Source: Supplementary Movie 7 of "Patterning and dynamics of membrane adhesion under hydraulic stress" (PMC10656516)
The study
The authors stick artificial giant lipid vesicles to each other or to a flat supported bilayer through biotin-NeutrAvidin bonds, make the outside medium hyper-osmotic so that the vesicles lose water, and film the adhesion zone. They combine this with modelling. There are no cells.

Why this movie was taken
It shows a contact between two free vesicles, with no solid support under the contact. Both contain 0.5 mol% biotinylated lipid and received a 50 mM hyper-osmotic shock. Red is rhodamine-labelled membrane lipid; green is DyLight488 NeutrAvidin, marking the bonds. Dark, green-free patches inside the green adhesion zone are blisters, fluid-filled pockets between the membranes; they are already present in the first frame. Single panel, 3D confocal reconstruction, 29 frames. The printed clock runs from 00:00 to 00:28; its unit, and the time since the shock, are not stated. Scale bar 20 µm.

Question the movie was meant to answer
What happens over time to the blisters and the adhesion zone between two unsupported vesicles?

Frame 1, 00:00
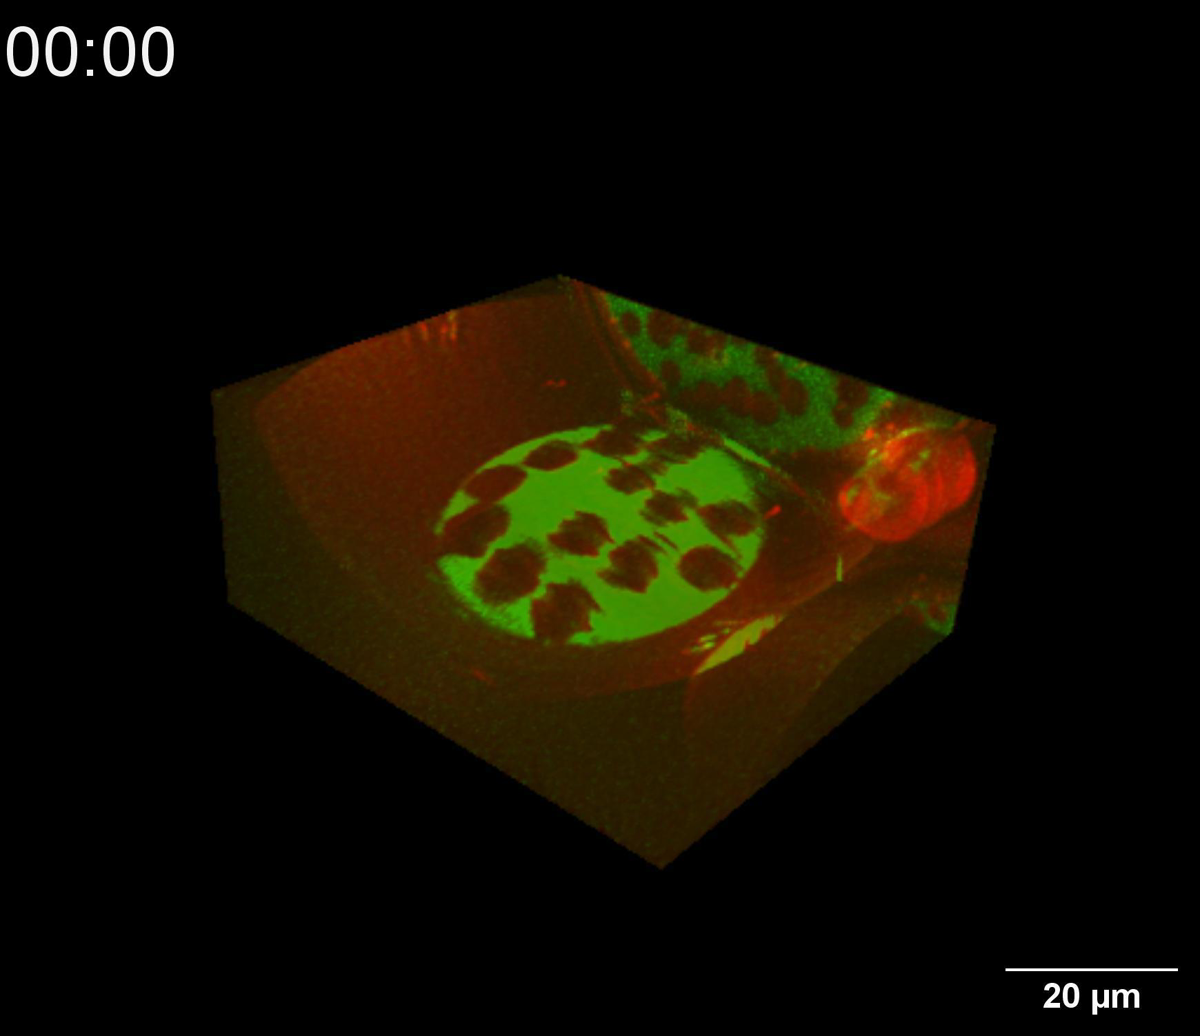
Two giant lipid vesicles are held together by a disc of NeutrAvidin bridges, each linking biotinylated lipids on the two facing membranes. Lipids are fluid, so the bridges can probably drift and gather in the contact, in keeping with the strong NeutrAvidin signal inside the disc and the weak signal on the free membrane around it. The hyper-osmotic medium draws water out through both bilayers. Over the free surface that water simply leaves, but in the contact it enters a thin, bond-filled cleft and must seep sideways to the rim. If it arrives faster than it drains, pressure should build up and push the membranes apart.

That has already happened here. A dozen or so blisters, several micrometres wide, interrupt a contact nearly 40 µm across. Rhodamine lipid remains visible where NeutrAvidin is missing, so the membranes probably persist there while the bonds have broken or been pushed aside. Bonded membrane still surrounds most pockets, though some reach the rim and may be open to the outside. The ragged outlines of the central blisters may come from movement between optical slices. A second, dimmer NeutrAvidin-rich area behind is patchy too. The movie now tests whether the blisters grow, merge, drain or heal without a solid support.

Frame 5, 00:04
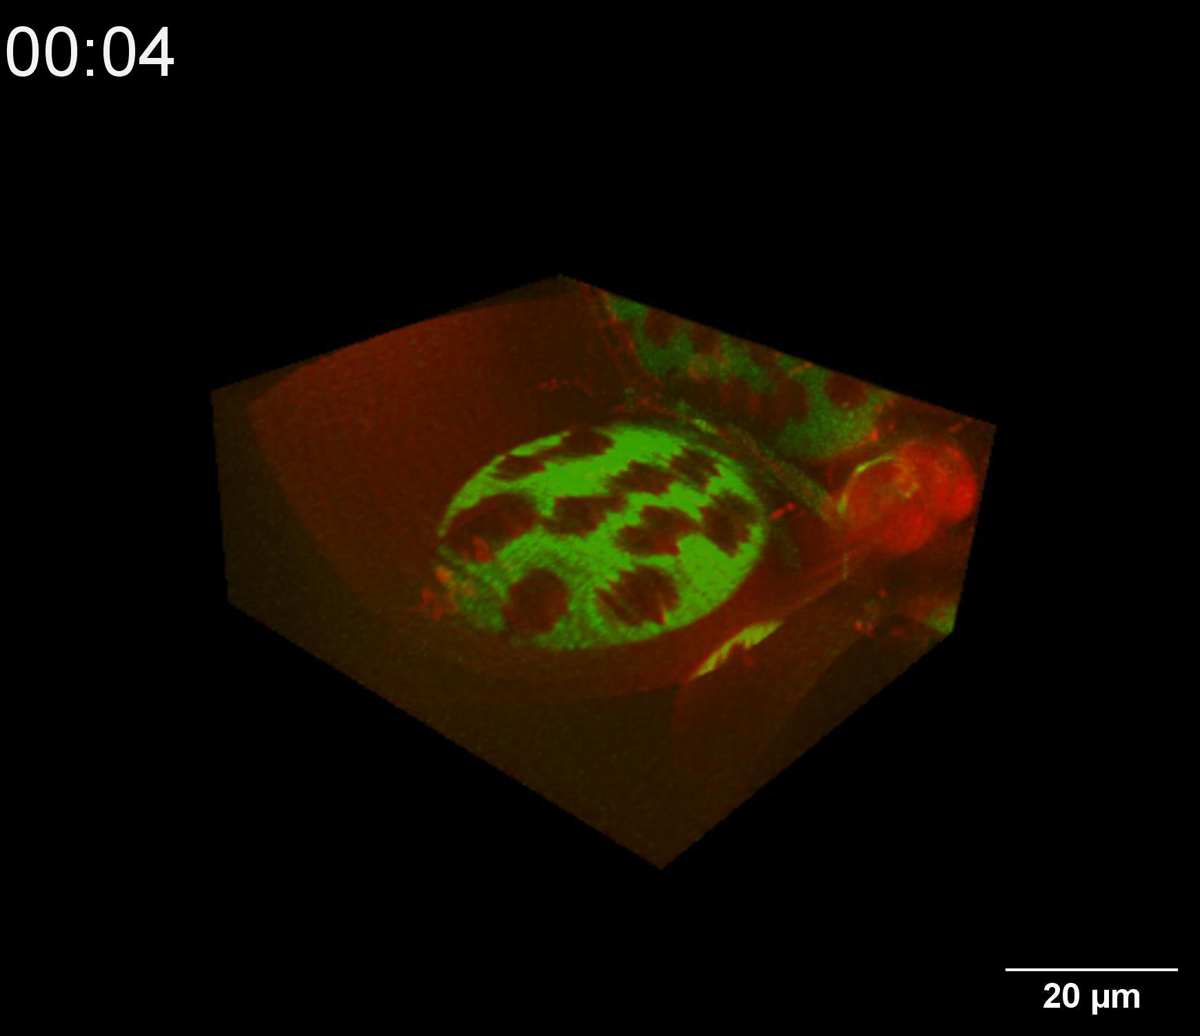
The blisters are mobile: over these four clock units they shift and rearrange inside the contact, while the disc of NeutrAvidin bonds keeps nearly the same outline. The pattern changes so much between frames that individual pockets cannot be followed reliably. With no solid support, both bonded membranes are fluid, so the bridges can probably flow around each pocket, or the whole bonded sheet may circulate. Ragged blister edges recur, supporting the earlier idea that they move during the scan. Blisters in the contact behind stay closer to their original places, which argues against simple drift of the sample.

The pockets have not healed. Slightly fewer are distinguishable, and a long one at the near-left rim could be two merging, though no fusion is resolved. NeutrAvidin has become dimmer and grainier along the near-left part of the disc, perhaps because bonds are sparser there or the membrane has tilted. Rhodamine-rich clumps collect at that rim, possibly excess membrane from deflation.

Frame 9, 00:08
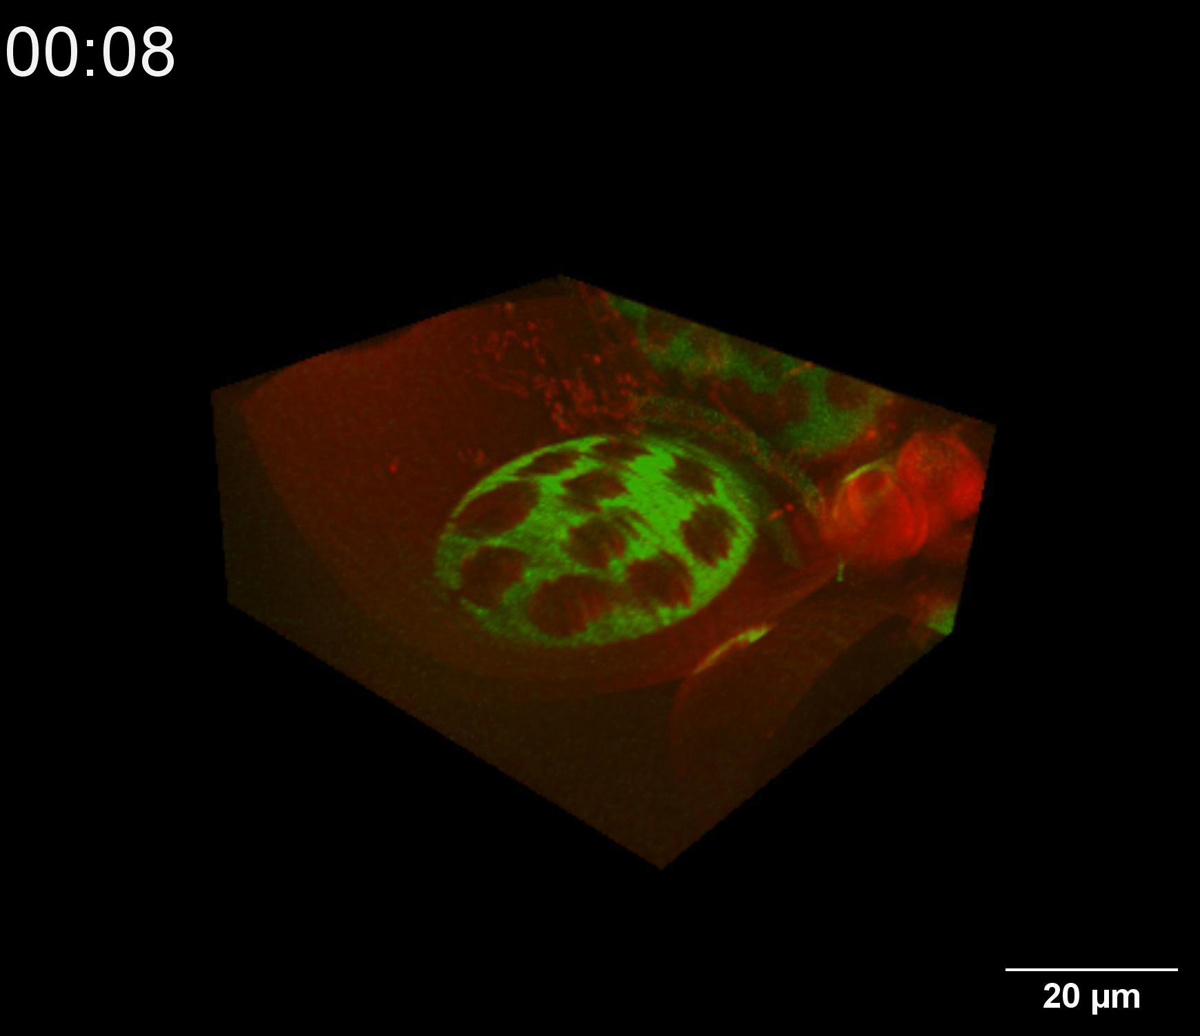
The blisters persist and keep moving while the bonded disc draws in a little: it narrows by about 1 µm and loses roughly 8% of its projected area, mostly by 00:06, and then holds. About ten pockets remain, so this interval shows no clear net merging or healing. Only those toward the left and front rim have smooth, rounded outlines at 00:08; the central and far ones are still toothed, so they probably still move during the scan. Rounding would also fit pressure inside each pocket and the cost of bonded edge pulling a fluid boundary toward a circle. The front pockets rearrange strongly, whereas those in the contact behind hold their places.

NeutrAvidin signal also fades in the surrounding medium and on free membrane, so general dimming is probably bleaching rather than lost bonds.

The clearest new event is on the free membrane behind the disc, where many rhodamine-rich beads and short threads appear late in the interval. A vesicle losing water keeps its lipid, so it gains spare area; other deflated vesicles store this in tubes (PMC6081385), and these are probably similar, though debris carried in is possible. The clumps seen earlier at the near-left rim have gone, so they were not a lasting membrane store there.

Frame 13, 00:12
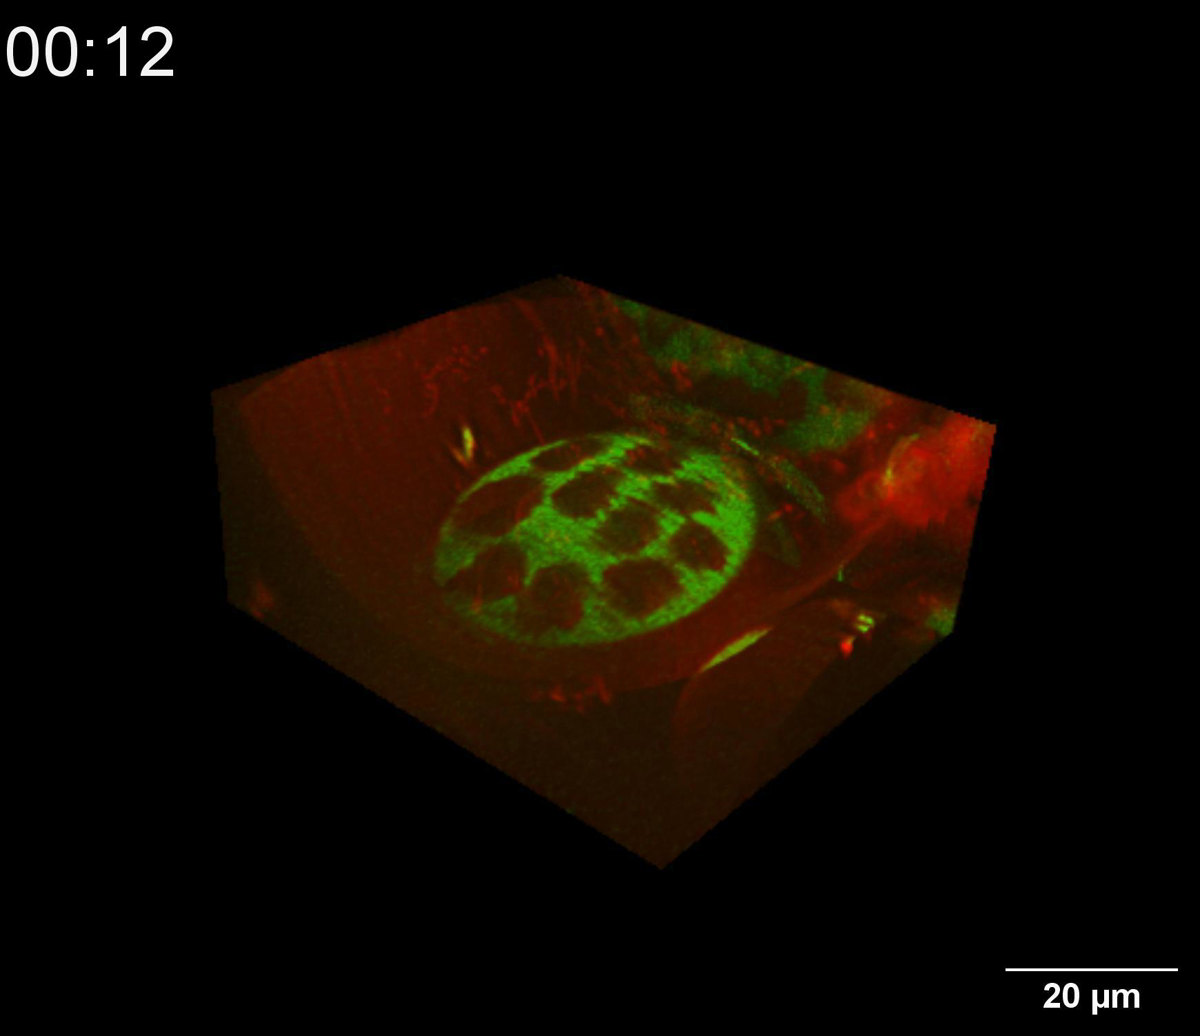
The blistered contact is close to steady: the bonded disc keeps its outline, and about ten pockets remain without clear fusion, drainage or healing. Most can now be followed, since they shift only about a pocket's radius or less and largely keep their neighbours. This suggests slower rearrangement than before, with pressure in the pockets perhaps nearly balanced by the bonds around them. The pockets become smooth and round midway, then those toward the far side turn ragged again, so the earlier rounding was not lasting relaxation. Some near-left pockets are separated by only thin, dim NeutrAvidin bridges, where merging would be easiest.

A fragment carrying both lipid and NeutrAvidin travels roughly 20 µm over the free membrane toward the disc, so material is moving on or beside that surface. The beads behind also reshuffle. Fast particles caught in successive slices can look like beaded rows, which weakens my earlier reading of tubes and buds. The small vesicles beside the contact lose their separate outlines; whether they fused or moved is unclear.

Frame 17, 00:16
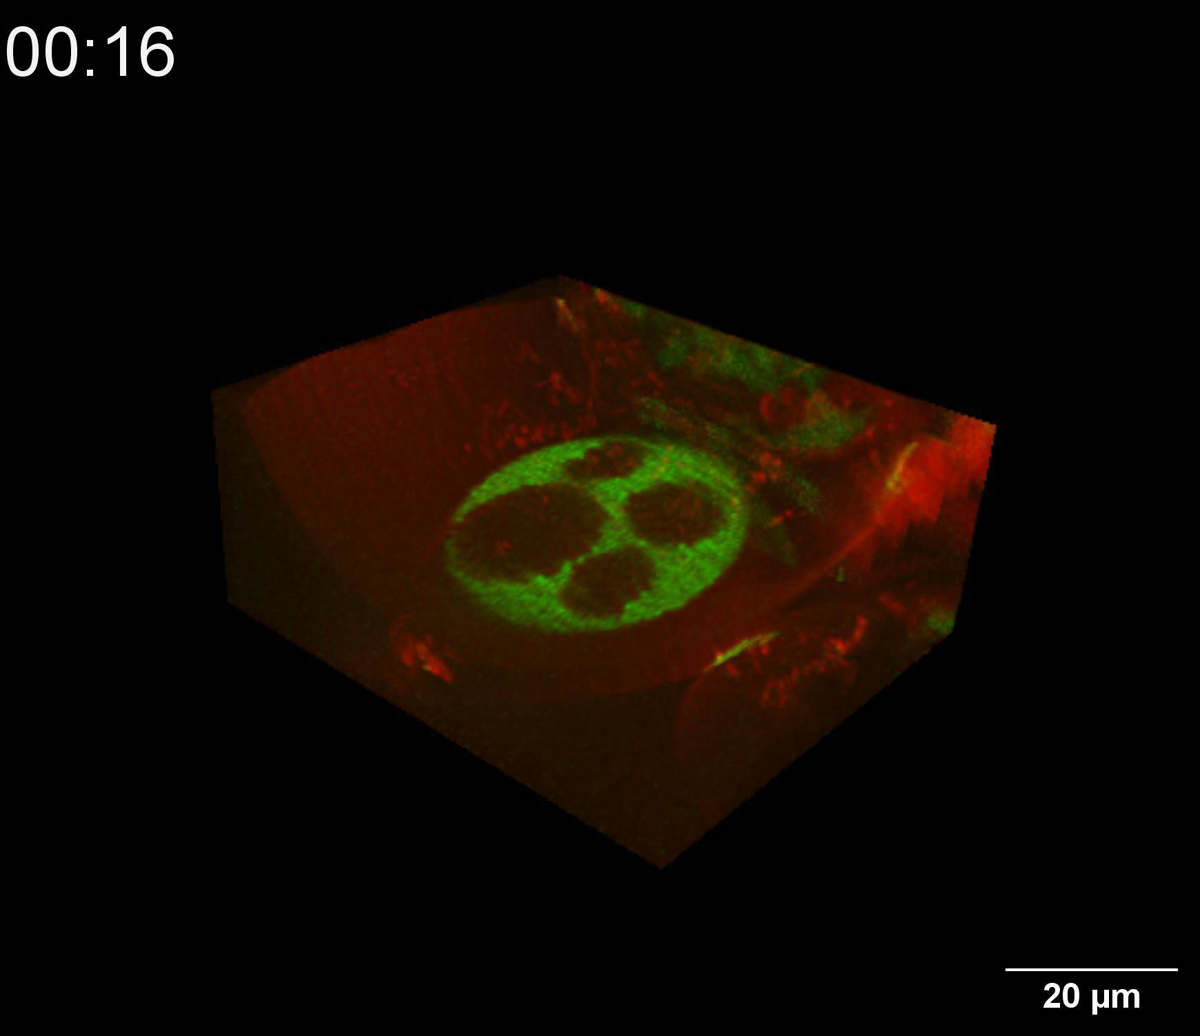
The blisters now coarsen by merging: ten pockets become nine by 00:13, seven by 00:14, five by 00:15 and four by 00:16. The near-left pocket enlarges first, at 00:13, as its neighbour across a dim NeutrAvidin bridge disappears. By 00:14 one pocket about 15 µm long replaces it and the pocket beside it, reaching nearly 18 µm by 00:16. Pockets in the centre and toward the far right, then the two at the front, are likewise replaced by fewer, larger ones. No fusion is caught, but large pockets replace neighbours within one frame, which favours rupture of the bonded strip between them over small pockets slowly draining into big ones. Fewer, larger pockets have less bonded edge, probably the energetic gain, and fluid membranes let the bridges flow aside.

The total blistered area does not clearly grow, so the pockets mainly reorganise. The contact itself contracts in step with the mergers, from about 37.5 to 35 µm wide and by some 13% in projected area, so the loss is of bonded area. NeutrAvidin refills the near-left part, so the earlier local dimming was not lasting bond loss there. From 00:14 the largest pocket reaches the near-left rim, where little or no NeutrAvidin separates it from the outside. The near-steady state I described at 00:12 was only a pause.

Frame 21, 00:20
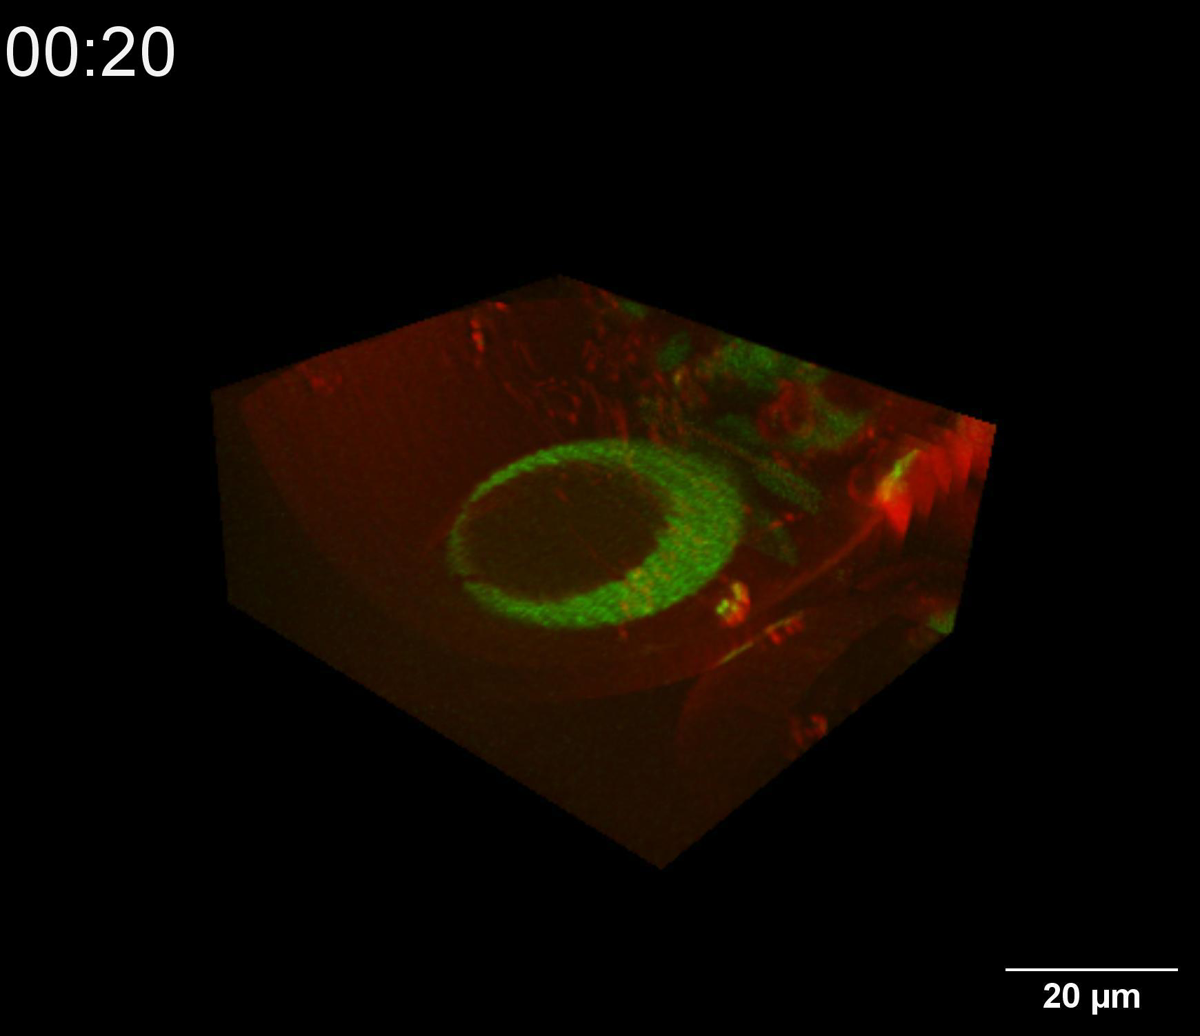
The coarsening runs to its end: four blisters become one within a single clock unit, by 00:17. The bonded strips that separated them have gone, and NeutrAvidin now lies in a crescent around one round pocket about 25 µm across. At 00:17 straight, bright breaks cut the far-right bonded zone, probably because the contact rearranged between optical slices, so the last merger was fast. From 00:18 to 00:20 the pocket barely changes.

The total blistered area is unchanged, while the contact contracts by only about 6%. The bridges therefore seem to have been largely carried aside with fluid membrane, though some may be more tightly packed or lost; the NeutrAvidin signal fades everywhere, so it cannot settle this. One round pocket has the least bonded edge, which probably makes this arrangement stable. It sits off-centre, leaving only a thin strip at the near-left rim. A narrow gap interrupts that strip from 00:17 onward, where the large pocket already met the rim. It could be an opening through which fluid escapes, or a mismatch between slices. Rhodamine-rich specks in the pocket become sparser at 00:20; they may be excess membrane or moving debris.

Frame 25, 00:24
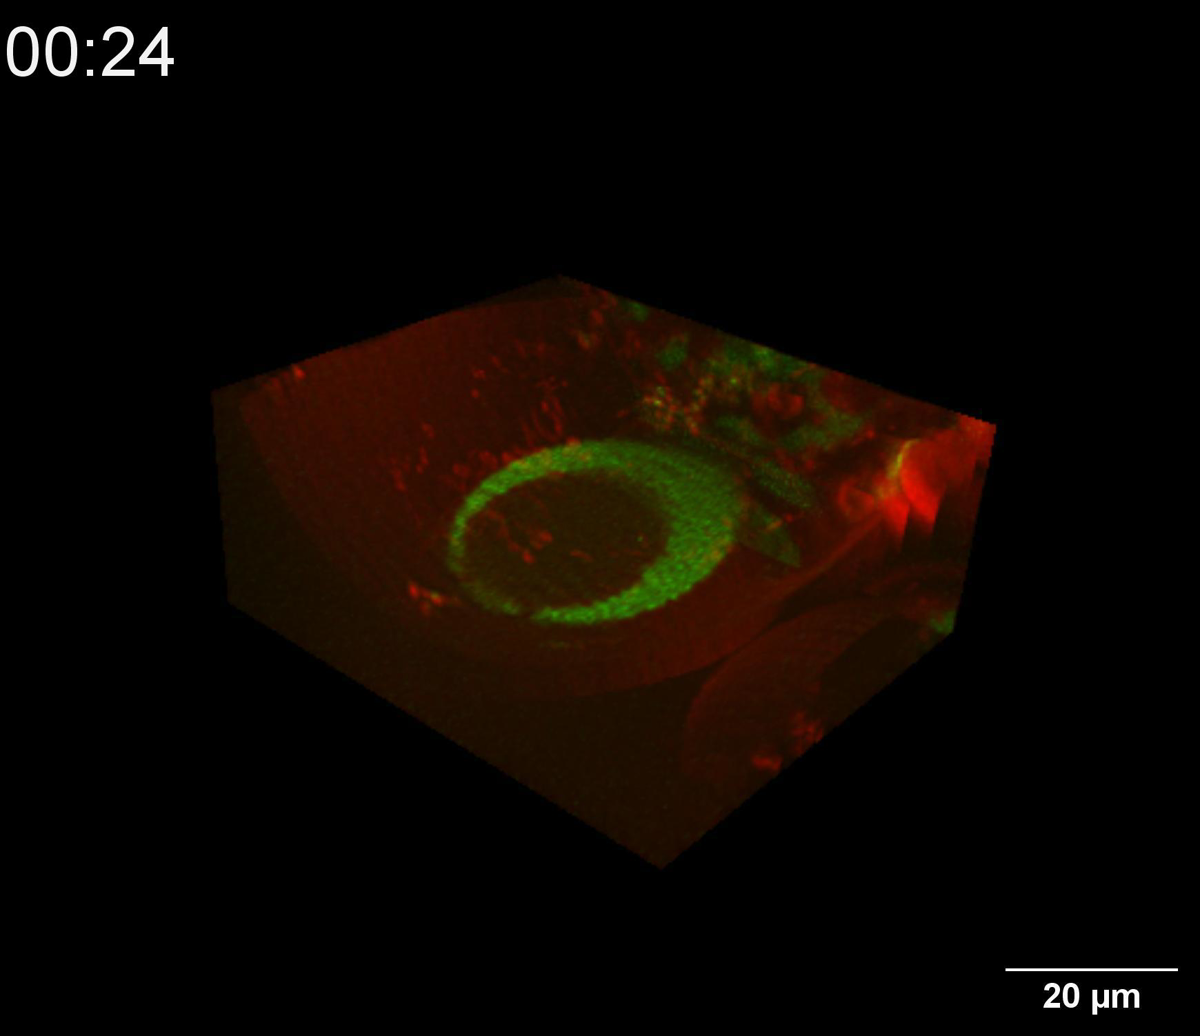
The merged blister holds as one pocket about 25 µm across, and the bonded crescent around it keeps nearly the same outline, so the contact has almost stopped changing. No bonded strips remain inside it to rupture. The pocket neither drains nor heals, probably because its pressure is near balance with the bonded edge.

What still changes is its position: bonded membrane thickens along the far-left rim, from about 2 to 3 µm, and becomes thinner and dimmer toward the front by 00:24. The pocket has probably slid forward by little more than 1 µm as fluid membrane carried the bridges around it. The narrow gap has moved along the rim from the near-left to the front with this thin stretch. At 00:23 the two ends of the crescent there lie side by side rather than in line, as a slice mismatch would leave them. If it is a real opening, fluid is not escaping fast enough to visibly shrink the pocket.

Rhodamine-rich specks return inside the pocket from 00:21 and change places every frame, as do the beads outside, so the sparse moment at 00:20 was not a lasting clearance. They look like mobile tubes or debris.

